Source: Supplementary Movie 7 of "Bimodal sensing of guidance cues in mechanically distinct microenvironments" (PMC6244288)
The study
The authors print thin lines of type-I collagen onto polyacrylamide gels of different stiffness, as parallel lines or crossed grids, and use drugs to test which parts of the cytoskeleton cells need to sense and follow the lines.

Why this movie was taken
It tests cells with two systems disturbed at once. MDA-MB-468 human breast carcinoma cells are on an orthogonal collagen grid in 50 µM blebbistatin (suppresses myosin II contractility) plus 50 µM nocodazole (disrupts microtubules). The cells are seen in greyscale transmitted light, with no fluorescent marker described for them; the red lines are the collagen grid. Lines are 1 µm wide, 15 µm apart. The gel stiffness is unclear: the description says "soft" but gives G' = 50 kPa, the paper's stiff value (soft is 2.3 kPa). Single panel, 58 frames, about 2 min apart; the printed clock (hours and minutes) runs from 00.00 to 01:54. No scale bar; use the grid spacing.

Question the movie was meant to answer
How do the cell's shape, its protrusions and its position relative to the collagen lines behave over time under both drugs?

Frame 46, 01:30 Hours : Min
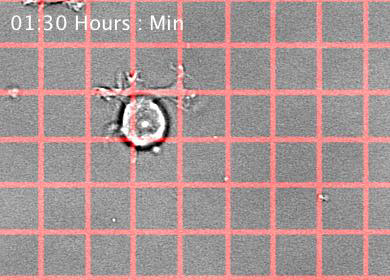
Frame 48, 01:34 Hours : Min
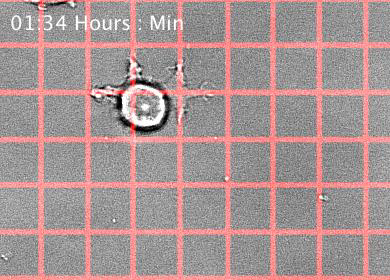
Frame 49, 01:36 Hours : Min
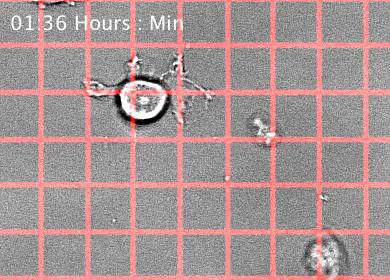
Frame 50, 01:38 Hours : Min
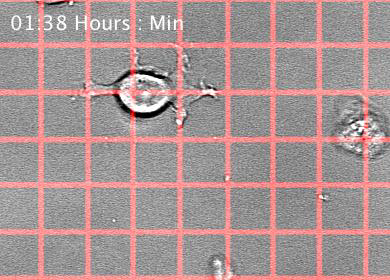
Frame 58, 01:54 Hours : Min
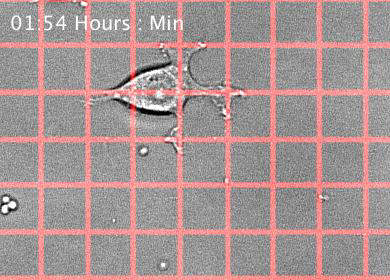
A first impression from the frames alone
An arm that looks almost cut off from the body keeps its tip, is reconnected, and becomes the new front. Seen: at 01:34 the far arm's branches remain on collagen while its link to the body cannot be made out. At 01:36 only fine straight strands span bare gel. By 01:38 the tip is linked through a thickened lower branch, and by 01:44 this arm is the dominant three-branched front. Inference: a collagen-gripping tip may store direction through its adhesions despite little cytoplasmic continuity, and front choice may depend on anchorage more than on supply from the body. In many cells, thin attenuated links mark arms about to be lost, so the recovery is notable.

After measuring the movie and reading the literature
The "cut-off" arm was probably connected all along
In the one cell filmed, an arm that looked almost cut off in two frames was more likely still joined to the body by a thin, faint sheet hidden by the red line overlay and the dark rim around the rounded body, although the source paper does report real near-severed fragments under these drugs.

What speaks against my reading comes first. The source paper says that MDA-MB-468 cells in blebbistatin with microtubules disrupted often form micro-fragments apparently held only by nanoscale tethers (Fig. 7b), and Fig. 8d draws a tethered distal actin piece driving advancement. So a nearly cut-off, collagen-held tip is plausible here and already reported. The decisive test, a fluorescent cytosol or membrane, cannot be run on this movie. My path test also gives false links for particles within about 13 pixels of the body, and frame 48 fails it at one smoothing and is marginal at another.

The event is one arm in one cell over two frames. In the displayed colours the link is hard to see, but it lies along a red overlay that nearly saturates the red channel. Without red and the static grid, a flat outlined arm joins body and crossing at frames 46-47, a faint patch does so at 48, a textured web fills the space at 49 with the "strands" as its apparent borders, and the same web continues through 53. The bare-looking gap is only 2-3 µm, beside the strong dark rim of a rounded body.

The weakest point on the best body-to-tip path was 9.9 in frame 48 and 14.2-22.6 in frame 49, against 8.5-9.6 in frames 50-51, where the first reader accepts the link. Halo-side empty targets reached the lower arm value in 0 of 250 for each frame. Six of six loose objects well away from the body scored 3.0-3.8. Frame 49 passes at 4 of 4 alternative smoothings for all three tips. Thus a connection at frame 49 is well supported, and frame 48 is suggestive only; mean texture there is no higher than halo.

Best reading, about 75%: a thin lamella, temporarily low in contrast, into which the body then moved. Real thinning to tethers with refilling is about 22%; severing or replacement is very unlikely. Seen is low-contrast material between body and crossing; its thickness, cytoplasmic content and any directional memory in adhesions are untested.

A near-severed arm turning into a front appeared in 0 of 4 other movies in sampled frames; faint flat sheets appeared in 3 of 4. No second movie has both drugs. Supplementary Fig. 4a shows one such cell with arms stained through several crossings. Elsewhere, nocodazole-treated dendritic cells rupture when protrusions compete (PMC7265309). What would be new is only the recovery of a tethered tip as the front, and that is not shown.

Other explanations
(1) Real thinning to fine tethers in frame 48 and possibly 49, then refilling (~22%). For: the paper's own report and model for this drug pair; weak interior in 48; bright straight lines in 49. Against: textured web between those lines in 49; broad arm at 47 and 50. (2) Full severing and re-fusion (~1%): no separate fragment or tip retraction seen. (3) Arm lost and replaced (~2%): branches occupy the same crossing in all frames 47-53. Front choice by anchorage rather than supply: untested in any case; one event cannot separate them.

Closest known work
PMC6244288 (source, opened): nearest. Same cells and drug pair; reports micro-fragments on nanoscale tethers and models tethered distal actin pieces advancing. Left as new, if real: only the live refilling of such a tip into a front, not demonstrated here. PMC7265309 (opened, passages): nocodazole-treated dendritic cells fail to retract competing protrusions and rupture into motile pieces, also with Y27632; other cell type, loss rather than recovery. PMC10150694 (opened, passages): HL60 cells choose late between competing fronts; no thinning. PMC7374753 (search abstract only): fibroblast lamella filling between fibres.

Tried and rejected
My first report said arms in these drugs are usually filled and missed the paper's tether passage; corrected. First halo control used too small a body mask. Nulls of a check touched the cell and reached 17-27; not used. Mean texture by distance does not separate sheet from halo in frame 48. Column profile (SD 9.7 and 11.4 v empty maxima 5.3 and 4.7) is partly dark rim and not halo-matched. Bright-spot track locked on the rim. Checks stopped before finishing; only printed values used. Searches for a thin-necked protrusion that recovers gave no match.

